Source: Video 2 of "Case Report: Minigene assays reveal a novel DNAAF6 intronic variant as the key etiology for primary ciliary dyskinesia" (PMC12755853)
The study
The authors examine a 35-year-old man with suspected primary ciliary dyskinesia, an inherited disorder of motile cilia, and fertility difficulties. They sequence his exome, test a small intronic deletion in the X-linked gene DNAAF6 (c.515+3_515+6del, hemizygous) and examine his sperm. DNAAF6 is a factor for assembling axonemal dynein arms.

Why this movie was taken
To look at live human sperm and their flagella in the patient, for comparison with the control movie. Single panel, light microscopy; no fluorescent marker is described and no label is visible in the frames supplied. Magnification, frame interval, real duration and scale are not given. The file has 4011 frames.

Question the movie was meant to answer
What do the sperm and their flagella do over time in this sample?

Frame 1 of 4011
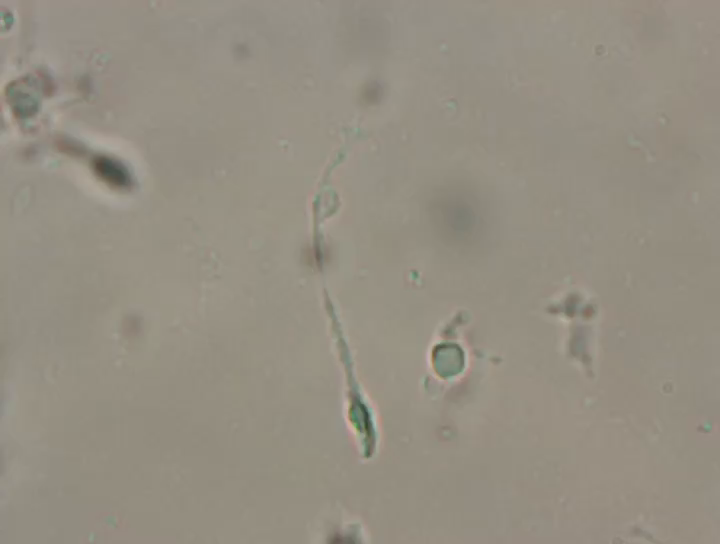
The system is the human sperm cell: a head carrying the condensed nucleus, a midpiece packed with mitochondria, and a long flagellum built around a 9+2 axoneme. In a normal flagellum, dynein arms use ATP to slide neighbouring microtubule doublets, and anchoring and regulation of that sliding turn it into bends that travel toward the tip and push the cell head-first. The arms are pre-assembled in the cytoplasm by factors including DNAAF6, and sperm from two DNAAF6-mutant men lacked detectable outer-arm intermediate chains and had shorter flagella than controls (PMC7909641). The movie tests whether these flagella, probably the patient's, can still bend and propel the cell.

At the start, one sperm lies nearly in the focal plane, with a narrow head and a gently curved flagellum that can be followed for five to six head lengths to a faint tip. So this cell did grow a tail, but a shorter one than the eight to ten head lengths of two traceable tails in the control movie. The small loop near its far end, perhaps a local coil or an attached membrane remnant, could hide some length. A second sperm lies out of focus, so its short-looking tail may simply leave the focal plane. Rounded bodies nearby could be other cells or residual cytoplasm. The smooth curve could be a resting shape or one instant of a beat; a single frame cannot show motility.

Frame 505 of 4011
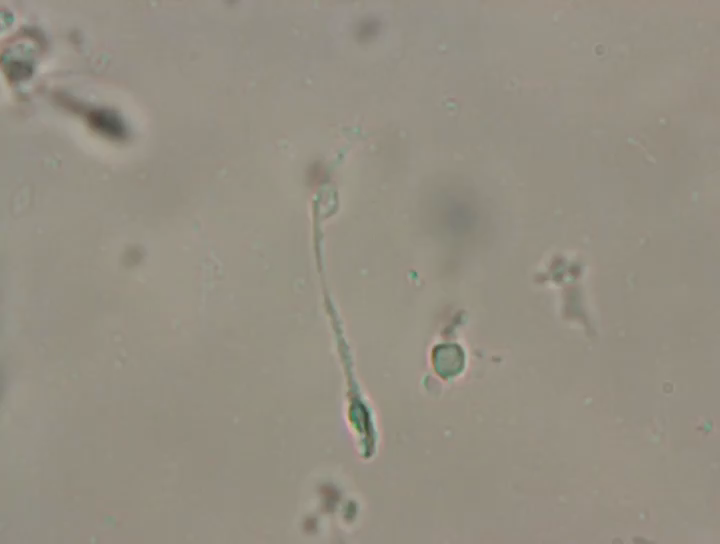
Neither sperm shows active movement in this interval. The focused cell holds the same gentle tail curve at every moment, with no bend travelling from midpiece to tip and no head rocking. It is probably stuck to the glass, but sticking alone would not stop a working flagellum from beating, so its axoneme is apparently generating no coordinated bending. The loop also keeps its place and form, which suggests a fixed feature rather than a passing bend; the faint tip beyond it cannot be judged.

The second sperm shifts by about a head length, but obliquely, partly sideways and partly tail-first, the wrong way for swimming. The neighbouring clump and other loose bodies move in the same direction. Fluid is therefore carrying it, with material at different depths moving at different speeds.

Too few dynein arms, as expected with DNAAF6 loss, would explain a built but still tail. Cell death or ATP depletion would look the same, and the movie has no viability test.

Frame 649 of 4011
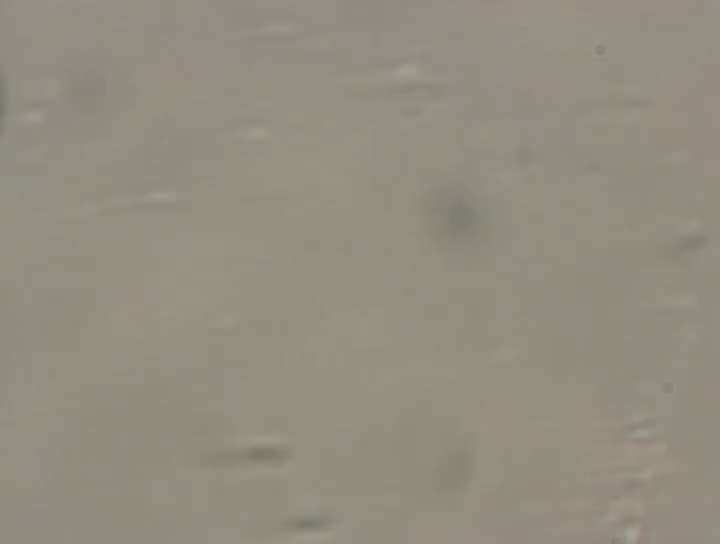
The focused sperm stays immotile for as long as it is in view. Its flagellum keeps the same shallow curve and its distal loop from one moment to the next, and the head neither rocks nor advances. A working axoneme, even in a cell held at the head, would keep changing the tail's shape, so this repeated stillness strengthens the reading that dynein-driven bending is absent here. It does not tell missing arms from a dead or ATP-depleted cell.

The second sperm drifts by only about a third of a head length, again obliquely and partly tail-first, in step with a loose rounded body nearby, which points to fluid carrying it.

Both cells then leave view at once as another field with loose bodies and part of a large, smooth-edged round body appears. They did not swim away: by the current frame the whole preparation smears in one direction while a dark spot in the optics stays put, so the operator is probably moving the stage. The streaks are no evidence of motility.

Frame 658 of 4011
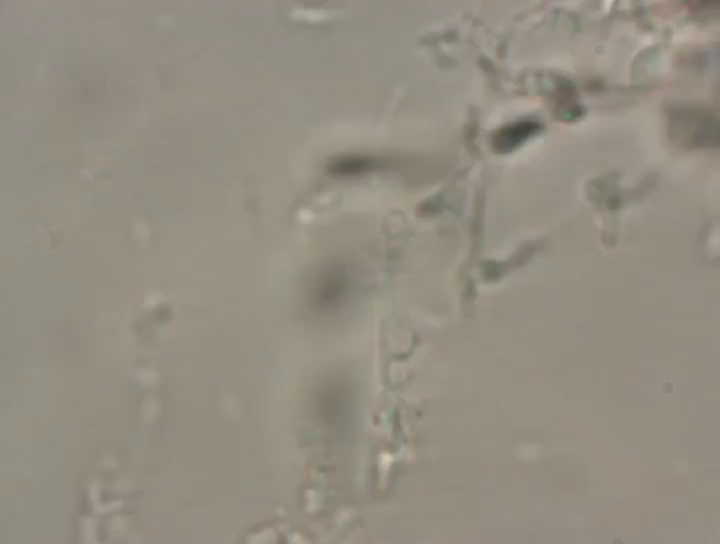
The cells now in view belong to a new part of the sample, so their appearance is not a biological change. The earlier smear has given way to fairly sharp outlines, so the stage has slowed or stopped, and this single view cannot show whether anything here beats.

The new field holds an aggregate of cells, strands and small ring-shaped vesicles. Next to it, a few small bodies each carry a short, thick, slightly crooked extension. They could be sperm with stunted or irregular flagella: men lacking dynein-assembly factors, including DNAAF6, have significantly shortened sperm flagella, by at least 4 µm on average (PMC7909641). They could also be sperm whose long tails leave the focal plane, or shed cytoplasm and debris. The dark, compact oval body could be a sperm head or another cell, since no tail can be traced from it.

Such clumping probably reflects mucus, dead cells or residual cytoplasm, and is not specific to dynein loss. The useful test is whether these extensions change shape in the next frames.

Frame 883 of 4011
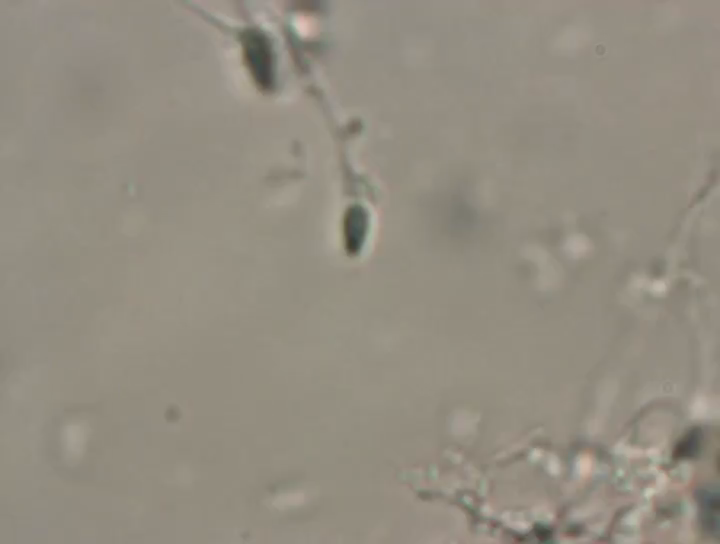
The sperm in this clump still show no beating once they are brought into better focus. A cell with a tapered, head-like end hangs from a strand leading back to the aggregate, and a long beaded filament, possibly a flagellum with membrane blebs or debris, lies beside it. Both hold their curves, apart from a slight shared shift. More of the filament appears through refocusing, not growth. Focus also shows that one of the bodies I thought might have a stunted tail is continuous with a longer strand, so that sign of short flagella is weaker.

The stage then moves to another area, where two sperm have compact heads and tails running back toward a second aggregate. Their tails keep the same gentle curves there through a change of focus. The stage leaves them for a nearly empty area and returns at the end of the interval. The nearer one has thickened material at its neck and a bead along the tail, perhaps retained cytoplasm or adhering debris. Its tail is long enough to suggest that a scaffold was built, and it has not bent so far, though the clear views are few.

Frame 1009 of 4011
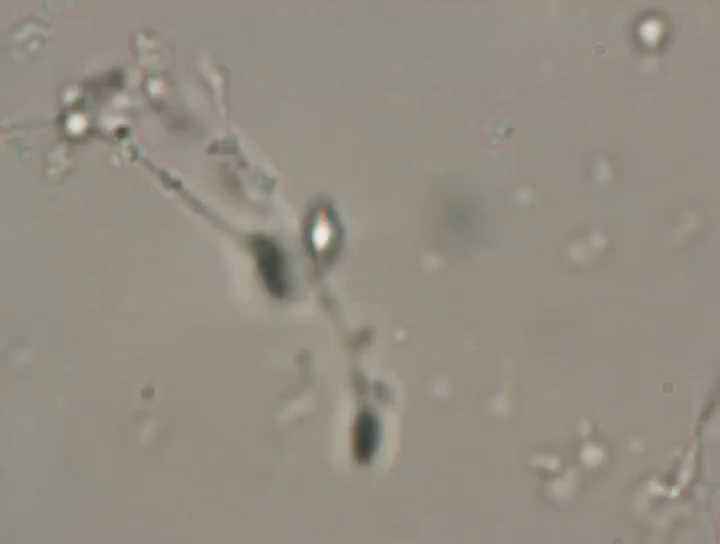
The sperm in this group still generate no visible flagellar bending, though the group travels several head lengths, mostly head-first. That is not swimming: the heads, the loose bodies beside them and the separate strand across the field shift together, so the stage or the fluid is carrying everything. Relative to one another the cells hold their spacing, and the lower sperm's tail keeps one shallow curve whenever it is sharp.

Refocusing shows the bead on that tail as a small side attachment and a rounded mass at the neck, probably retained cytoplasm or adhering debris. At the upper head, two strands at different depths run back toward an aggregate, one straight and one thickened and beaded, so which is its own flagellum is uncertain. A third head-like body lies at another depth. The heads' change between dark and bright is focus, not physiology.

The cells probably adhere by their tails, but such tethering should leave active flagella able to bend. Their stillness again fits failed dynein function, with death or ATP loss not excluded.

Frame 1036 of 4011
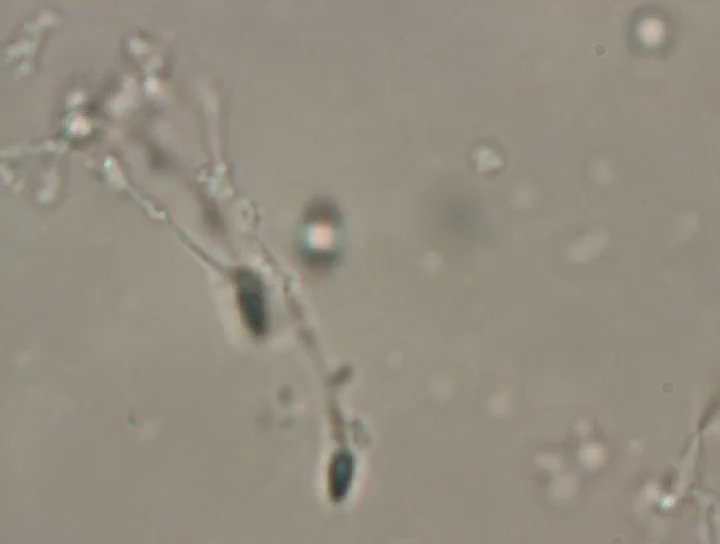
The two sperm are being carried by slow fluid flow and still not swimming. They slide together, roughly head-first, by somewhat more than half a head length at a steady pace, and loose particles with no flagellum beside them go the same way. Other bodies, including a bright rounded one and part of the aggregate, hardly move and are probably on the glass. That corrects my last note for this interval: the stage is not carrying everything. Because the tails move with the heads, away from that fixed part, firm attachment there is also less likely.

Better focus sorts out the two strands. The straighter one joins the base of the upper head, while the beaded one appears continuous with the lower sperm's tail, making that flagellum at least six head lengths long. A scaffold was therefore probably built. Neither tail bends beyond a slight passive turn, which fits missing dynein force but still does not exclude dead or ATP-depleted cells.

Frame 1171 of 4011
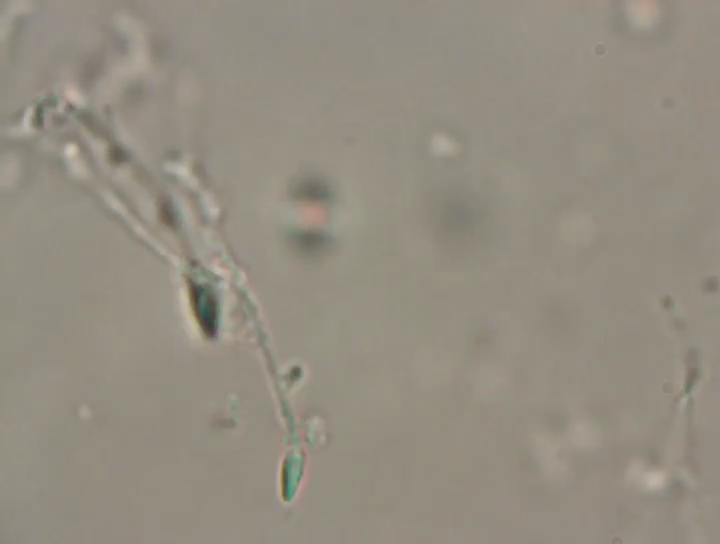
The two sperm are still riding the fluid, and this interval shows it especially clearly because the current turns back. They first drift head-first by nearly a head length, slowing down, then travel back tail-first to about their starting level. A loose body well away from them slows and reverses at the same time. The bright rounded bodies hold still through the forward drift and shift less during the return, so a small stage movement probably adds to the backward flow.

Neither flagellum changes its beat during the reversal, because neither beats: the lower tail keeps its shallow curve from neck to distal part, now in sharp focus.

One earlier reading needs correcting, since there are three strands: the brighter beaded one leads to the lower sperm, while a straight one and a darker one with two swellings both reach the base of the upper head. The darker one could be a second tail or an overlapping cell. The immotility still fits weak dynein function, without excluding dead cells.

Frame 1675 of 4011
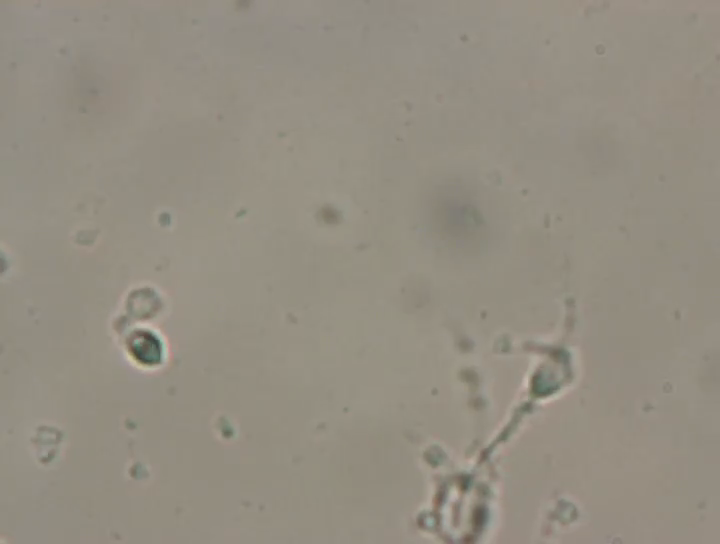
Neither the first pair of sperm nor the next cells produce a beat in this interval. The pair keep riding the fluid: they edge head-first, are swept tail-first by about two head lengths, then come back toward their starting place in two steps. A loose body lying apart makes nearly the same excursion at the same times, while the two bright-centred bodies on the glass hold still. The moves are therefore oscillating flow, not stage movement and not swimming. Their tails keep their curves throughout, so neither being pushed forward nor backward brings out any active bending.

The operator then passes a thick, stringy clump with narrow head-like cells and stops at other cells. A compact oval, probably a sperm head, adjoins a ring-shaped body that could be swollen residual cytoplasm or a coiled tail; no extended flagellum is traceable. Another head-like cell has membranous projections and a stalk, possibly a flagellum, running into a vacuolated clump. Both keep their form apart from refocusing and small shifts. Such shapes could reflect abnormal sperm formation or degeneration, and the latter would leave the stillness less specific to dynein failure.

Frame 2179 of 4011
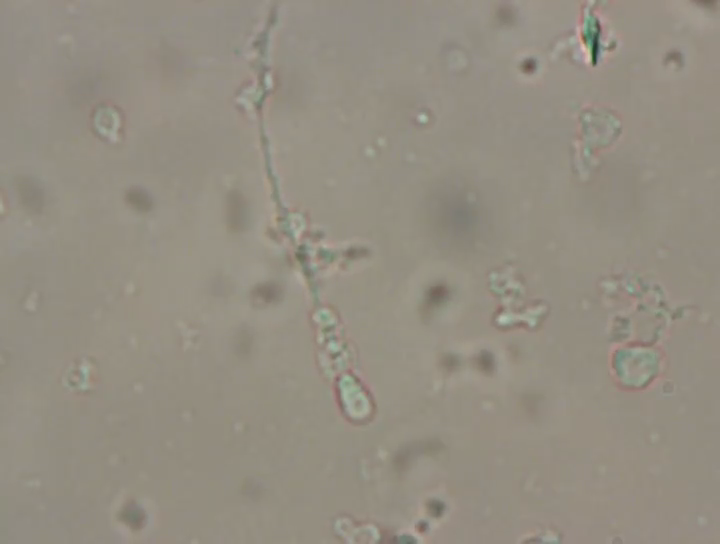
This newly reached sperm is attached, probably to the glass, and its flagellum generates no bend. The stage first passes a stringy aggregate of cells and vesicles, then stops. From there, the head and tail hold position and shape while blurred bodies at another depth drift by up to about a head length, slow and slightly turn back. The fluid is therefore still moving, and unlike the earlier drifting pair this cell resists it. A working tail fixed to glass would normally still whip or twitch, at least along free parts, but adhesion along much of its length could restrain it.

The tail runs more than seven head lengths before leaving view, the clearest sign yet that a long flagellum was built. The lumpy material behind the head is probably retained cytoplasm, or a disturbed or degenerating midpiece, and the side tufts could be debris. Pale spots in the head change with focus, so calling them vacuoles is uncertain. A narrow, dark, tapered body of head size at the edge of the field, with a strand running out of view, is probably a second sperm head seen edge-on; it holds still too. Weak dynein function fits; death or ATP loss remains possible.

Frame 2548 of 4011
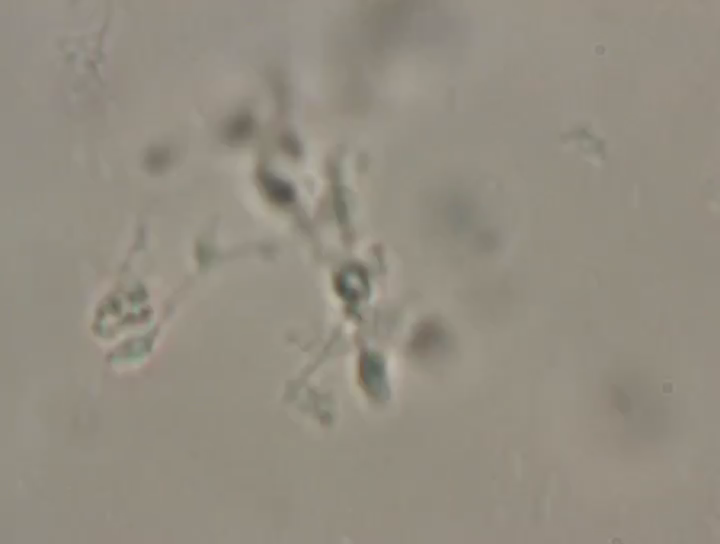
The attached sperm remains immotile for most of this interval: its long flagellum keeps one curve from neck to distal part, and the head does not rock. The fluid keeps moving around it. Blurred bodies at other depths drift mainly toward the tail end, by up to about a head length, with pauses and small reversals, and the free end of a projection on the tail tilts the same way by about a third of a head length. That projection is probably a flexible bit of membrane or debris pushed by the flow, while the flagellum neither yields appreciably nor bends by itself. The probable edge-on sperm head nearby stays put as well. Adhesion could hold the tail, so the stillness still cannot separate failed dynein from a dead cell.

Refocusing removes the pale spots in the head, weakening the vacuole reading, and shows a granular sleeve at the neck, most like retained cytoplasm.

The last view is a new field. Two head-like cells have stalks converging on a ring-shaped body, perhaps a coiled tail or cytoplasmic vesicle, beside a vacuolated clump. These sperm are probably joined by adhesion; one view cannot show whether they beat.

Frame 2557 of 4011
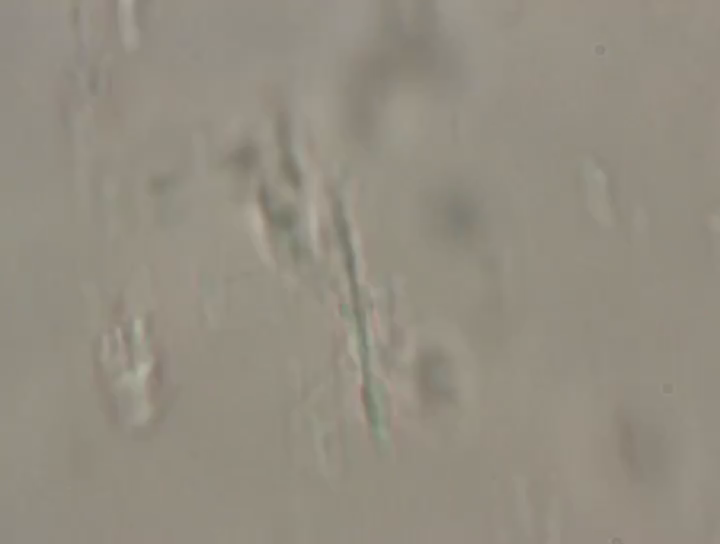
The sperm in this joined group show no activity of their own here; the stage is probably being moved again. The group, the separate vacuolated clump and bodies at other depths all smear along nearly the same direction, while two small dark spots in the optics stay sharp and in place. Swimming or beating would instead move individual cells and bend individual tails.

The long dark line that now replaces the ring-shaped body should not be read as a coiled flagellum springing straight. The upper stalk, the ring and the lower head already lay almost in a row, roughly along the direction of movement, so blurring merges them into one streak. Whether the ring is a coiled tail or a cytoplasmic vesicle therefore remains open.

This brief interval neither strengthens nor weakens the case for failed dynein function, because the blur would hide any small bend. The cells were in clear view too briefly to call this particular group immotile.

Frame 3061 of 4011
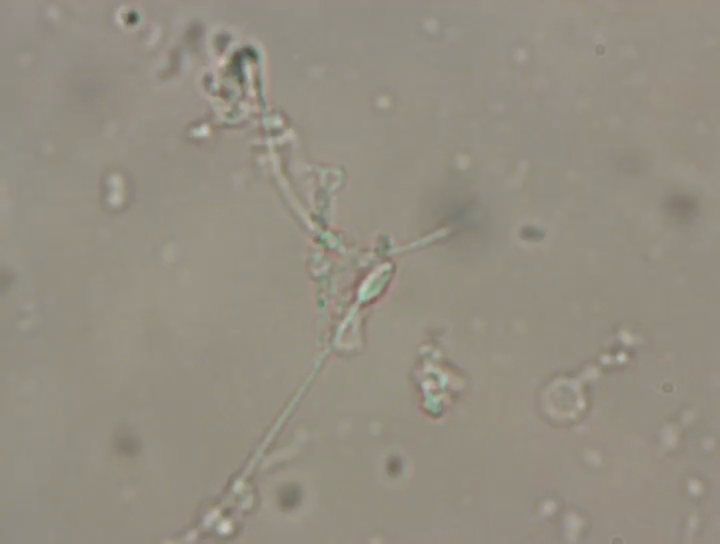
The joined group of sperm shows no beating once it can be seen again. After the smear, both heads, their stalks and the ring between them return with the same spacing and angles, and keep them while the focus is swept, so the streak was blur and the ring had not uncoiled. Refocusing also shows a thin curved thread linking the group to the vacuolated clump.

The stage then crosses a nearly empty area and stops at another sperm, which is held in place and generates no bend. Its head, neck and tail keep their position and shape. Blurred bodies at another depth are almost still at first, then drift past by most of a head length or slightly more, so flow continues around a cell that is probably stuck to the glass or tangled in the strands.

The tail runs nearly straight for about four head lengths before reaching vesicle-like beads, and about five before it is lost, again arguing that a scaffold was built. A thin flap beside the neck is probably retained cytoplasm or loosened membrane. Two more strands meet near the head: one curves to a vesicular clump, the other tapers away. Either could be another cell's flagellum; the smudge at the second's end lies in the optics, so it is not a head. None of the strands beats.

The head darkens and brightens with focus alone. Weak dynein function still fits, but adhesion, death or ATP loss could contribute.

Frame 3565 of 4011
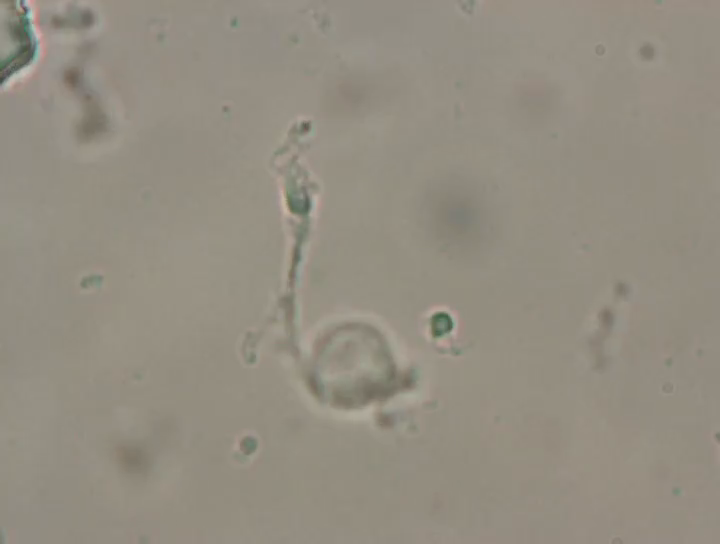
The attached sperm stays immotile through its last views: its head, neck and straight tail hold their shape and place apart from refocusing. Blurred bodies at another depth drift steadily past by nearly two head lengths, and one comes to overlap the tail, where it could be mistaken for a swelling. Flow therefore continues around a flagellum that neither yields nor bends, so the cell is probably anchored along much of its length.

The stage then moves to another cell with a compact head, shaggy membrane-like material around it, and a thickened, uneven stalk that is probably its flagellum. The stalk reaches a round body wider than a sperm head and seems to follow its edge. That body could be a leukocyte or immature germ cell stuck to the tail, or swollen cytoplasm holding a coiled tail. Head, stalk and round body keep their arrangement across two sampled moments while blurred material drifts slightly, so no beat is evident. Weak dynein function fits, but adhesion or degeneration could also explain this.

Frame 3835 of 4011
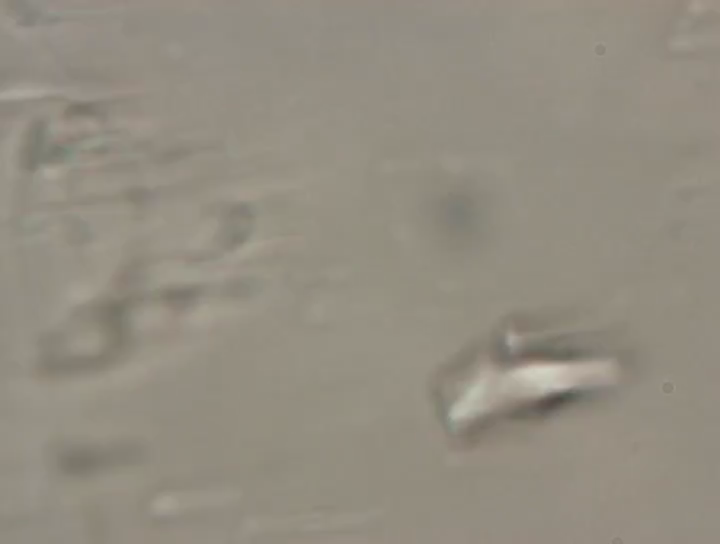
The anchored sperm stays immotile for nearly the whole interval, which extends the two sampled moments of my last note to a longer, clear view. Its head does not rock, and its stalk-like flagellum keeps the same line into the edge of the round body. Blurred material at other depths drifts past by up to about a head length or more, so the fluid moves while the cell resists it. Adhesion, to the glass or to the round body, could restrain the tail.

Refocusing pales the head. The thick lower rim of the round body appears continuous with the stalk and ends in a knob, so the tail may wrap around it, but a separate attached cell remains possible. A nearby compact body shows a short curved thread that never bends; it could be a sperm with a curled tail, or debris.

The stage then moves, smearing everything. The angular refractile object is probably a crystal. Semen can form crystals on standing, so if the sample had aged, death or ATP loss would compete more strongly with dynein failure.

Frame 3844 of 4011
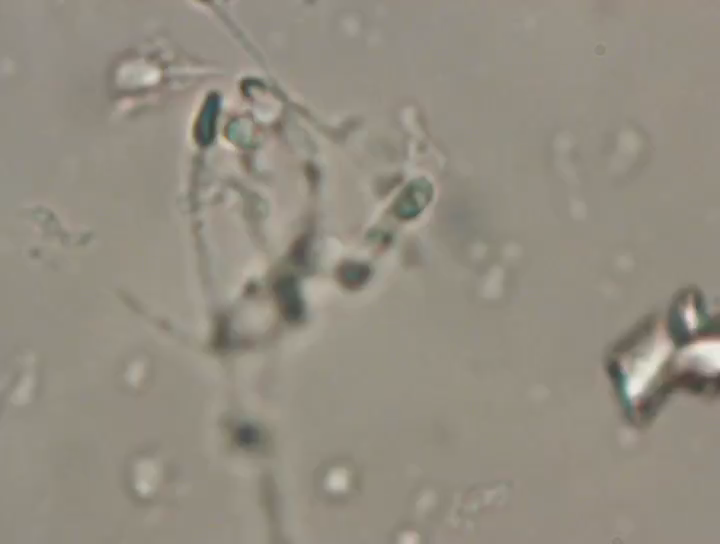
These sperm belong to a tangled aggregate, and they have not moved themselves into view. The group and the crystal-like object shift together by the same distance, so the stage carries both and then stops. The object's sharp facets, now in focus, support the crystal reading.

At least two head-like cells, one narrow and dark, probably a flattened head seen edge-on, and one broader oval, point outward from shared strands and dark bodies. The narrow head's tail runs several head lengths into this tangle, again arguing that a scaffold was built. The oval head has rounded masses in line behind it, perhaps retained cytoplasm or beads on the tail. A ring-like body in the tangle could be a coiled flagellum or a vesicle.

Immotile sperm commonly stick nonspecifically to each other, mucus and debris, so clumping does not single out dynein failure. The clear view is too brief to judge whether these tails beat.

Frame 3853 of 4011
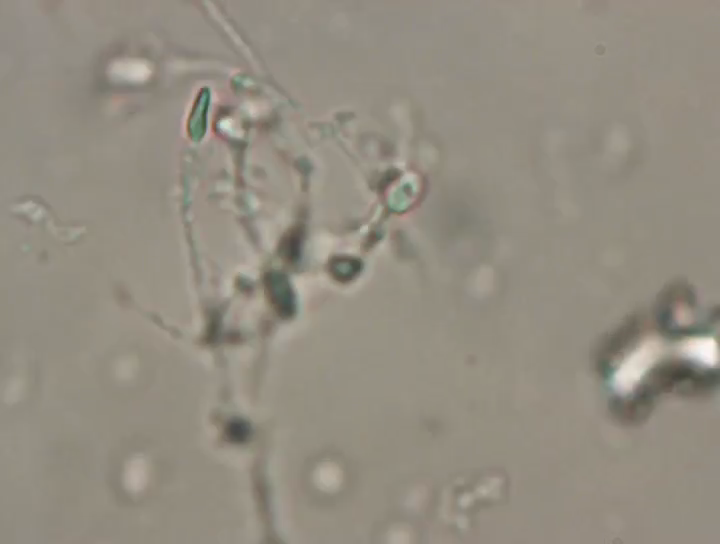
The sperm in this aggregate produce no visible bend, though this short interval is only a weak test. Heads, strands and crystal all shift slightly the same way while a spot in the optics stays put, so the stage or preparation is moving. The narrow head's tail keeps nearly the same line into the tangle.

Refocusing reveals more of the cells' structure. The narrow head is tapered, and the oval head joins a slender neck leading to a dark mass, probably retained cytoplasm or adhering material. The small dark spot in the oval head could be a vacuole or a focus effect. A body beside the narrow head now connects to a stalk entering the tangle, so it may be a third sperm.

The ring I noted in the tangle now looks more like a gap between separate bodies, weakening the coiled-flagellum reading. Several cells therefore probably converge by their tails. This fits passive sticking of immotile sperm, whether from failed dynein or from death.

